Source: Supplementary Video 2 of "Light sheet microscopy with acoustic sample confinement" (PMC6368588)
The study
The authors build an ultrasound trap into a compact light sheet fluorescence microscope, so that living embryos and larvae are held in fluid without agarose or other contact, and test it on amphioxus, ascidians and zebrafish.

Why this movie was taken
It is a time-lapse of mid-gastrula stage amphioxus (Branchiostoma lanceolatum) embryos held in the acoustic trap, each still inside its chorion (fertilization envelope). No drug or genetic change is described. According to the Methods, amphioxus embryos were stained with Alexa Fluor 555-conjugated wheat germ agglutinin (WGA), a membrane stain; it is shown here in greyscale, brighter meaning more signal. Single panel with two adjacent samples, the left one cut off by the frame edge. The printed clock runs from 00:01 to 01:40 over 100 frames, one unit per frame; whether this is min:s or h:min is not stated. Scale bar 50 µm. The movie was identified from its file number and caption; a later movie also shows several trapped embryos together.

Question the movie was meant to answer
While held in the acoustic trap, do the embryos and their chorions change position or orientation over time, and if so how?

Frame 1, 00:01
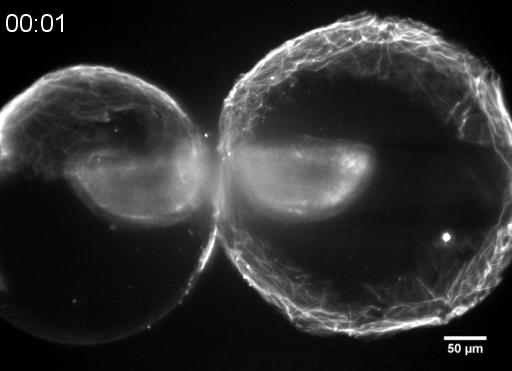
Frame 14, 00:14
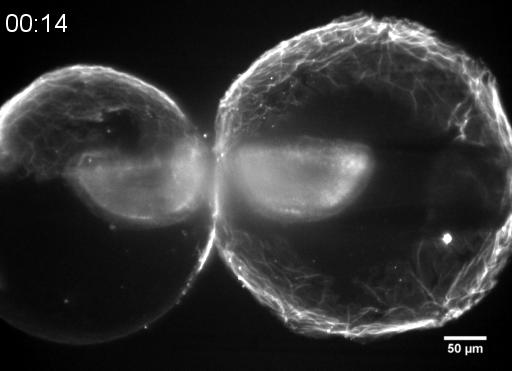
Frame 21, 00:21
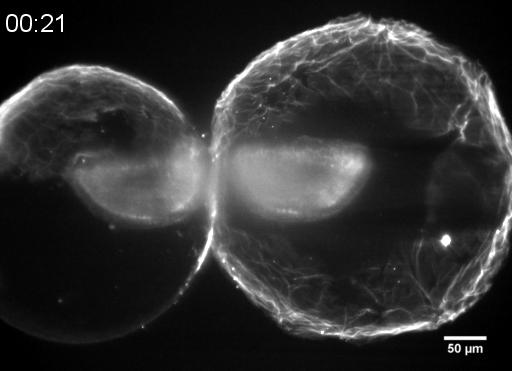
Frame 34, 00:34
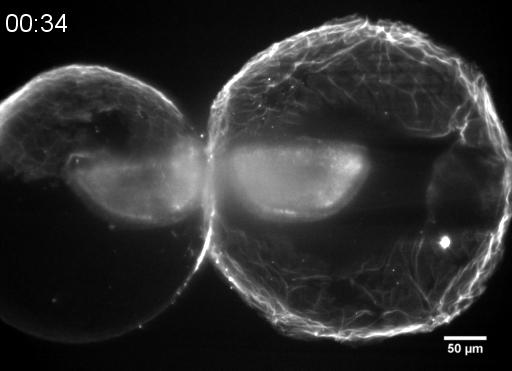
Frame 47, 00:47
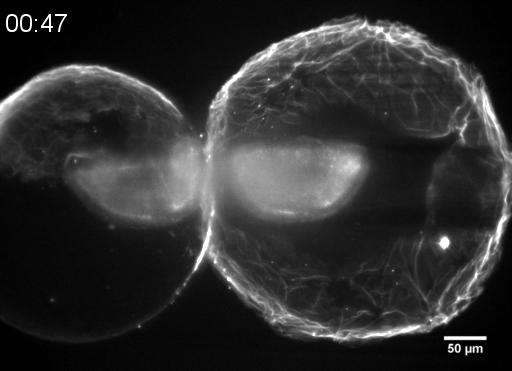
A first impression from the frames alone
Shared stepwise motion of two separate shells about every 13 frames. Earlier notes measured shared bursts near 00:19, 00:30-00:34, 00:42-00:46, 00:55-01:00, 01:08-01:12, after 01:21 and 01:35-01:38, with rests or small back-slips between them. The regular spacing and shared timing argue against two independent embryos or random stick-slip at the contact. Inference: a cyclic outside drive, such as trap frequency or power control, temperature control or stage refocusing, moves both shells. A dull alternative must be excluded first: video encoding with a repeating keyframe interval can hold small motion back and release it in steps. Steps spread over several frames and back-slips make that less likely but do not exclude it.

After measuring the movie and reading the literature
Two trapped embryos rock together every 13 frames
In one movie, two touching amphioxus embryos in an ultrasound trap, and the shells around them, rock about one micrometre back and forth together every 12 to 14 frames on top of a slowing drift; the cause was not tested and is probably in the equipment or the room.

The cause of this motion could not be tested: there are no logs, no beads and no sound-off control, and none of three other movies clearly repeats it. What follows rests on one movie of one touching pair.

Two amphioxus gastrulae sit in an ultrasound trap, each in its shell. Both shells drift and roll leftward, at first quickly and then more slowly. The first reader saw shared steps. They are there. Eleven of eleven tracked regions, on both shells, both embryos and a loose particle, have a best period of 12.65-12.80 frames, and all eleven exceed every correlated-noise surrogate. Eight steps fall at intervals of 12 to 14 frames, and the two shells' detrended paths correlate at 0.98. The cycle is a sawtooth of about 1 micrometre.

The steps are not bursts of faster rolling. The cycle keeps nearly the same size while the drift slows about threefold in the most mobile regions. A steady rocking is added to a fading drift, and the sum looks stepped. That corrects the first reading, and my own first draft.

Encoding is very unlikely: block structure is even across frames, with no convincing repeat at 10-15 frames, and the scale bar is still. A sideways shift of the whole scene may explain part of it, 0.24 pixel, but shells and debris also cycle relative to their embryos. Sharpness and brightness do not follow the cycle, so refocusing is unlikely.

I think a cycle outside the embryos is the more likely source, at 0.65. The beat ignores the falling drift speed, which disfavours stick-slip. The embryos move almost only along x, and the setup drawings suggest x is not the stiff acoustic axis. The trap is a tuned resonator, and such devices can be detuned by temperature. But the shells touch, so one sample could rock the other; shared timing alone does not show an outside source.

Evidence against a general effect is plain. Movie 1, on the same setup, lacks it, although an injected cycle was found at eight of eight phases. Movie 3 cannot say. Movie 4's similar component is probably a harmonic of its 38-40-frame shell rotation. The frame intervals are not stated.

The paper reports shell rotation and credits cilia and the trap; nothing periodic appears in the text, Figures 1-2, the supplementary passages read or the review file. The nearest papers opened cover resonance detuning and weak-axis drift in other devices. The finding is real, probably technical, and modest. Beads in the same trap, with drive and temperature logged, would decide it.

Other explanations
1. Video encoding (~0.02): 8x8 block signature is even in all frames and folding at 10-15 frames gives max z 1.6-2.6; the largest, 2.6, is at 13 frames, as expected from about 75 bins tested and a 1% spread. Step intervals vary 12-14 and motion reverses gradually. Original file keyframes were not readable here.
2. Pure stage, camera or optical shift as sole cause (~0.05): shell minus own embryo still cycles, 0.42 px (left low speck), 0.29 px x and 0.18 px y (right bottom), debris 0.29 px y. It may supply the common 0.24 px; right minus left embryo is only 0.13 px. The chamber hangs on a manual stage, so motor steps are unlikely but thermal movement is possible.
3. Refocusing (~0.03): no sharpness or brightness cycle; a magnification change would be radial.
4. One sample drives the other through contact, by a ciliary or other rhythm (~0.22): not excluded. Stick-slip driven by the drift is disfavoured because period and amplitude hold while speed falls about 1.7- to 3.6-fold in most regions.
5. Shell-rotation harmonic (~0.03): similarity falls steadily with lag, with no full turn.

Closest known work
Nearest by movie: PMC6368588 (opened): chorion rotation around held embryos; no shared cycle. Nearest by mechanism: PMC6235394 (opened, keyword passages): temperature and salinity shift the resonance of acoustic standing-wave devices; differs in being microfluidic, with no embryos and no periodic motion. PMC10944478 (opened, keyword passages): ultrasound-held zebrafish and spheroids drift more along the weakly confined axis; differs in occurring during commanded reorientation, no cycle. PMC10636118 (not opened): microscope positioning faults. Seven searches gave nothing closer. Left as new: only the regular ~13-frame shared rocking in this one pair.

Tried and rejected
My first draft said the roll speeds up and slows down with the cycle; a check went against that, since cycle amplitude holds (0.66 to 0.55 px) while speed falls, so the claim is now an added rocking. Trackers: a check failed and was replaced by; a check failed and was rerun as a check. Raw frame differences were unusable because brightness flickers. The scale-bar box of a check was contaminated by shell edge; a check replaced it. Movie 4's 12.6-frame peak is not counted because of its rotation harmonic.

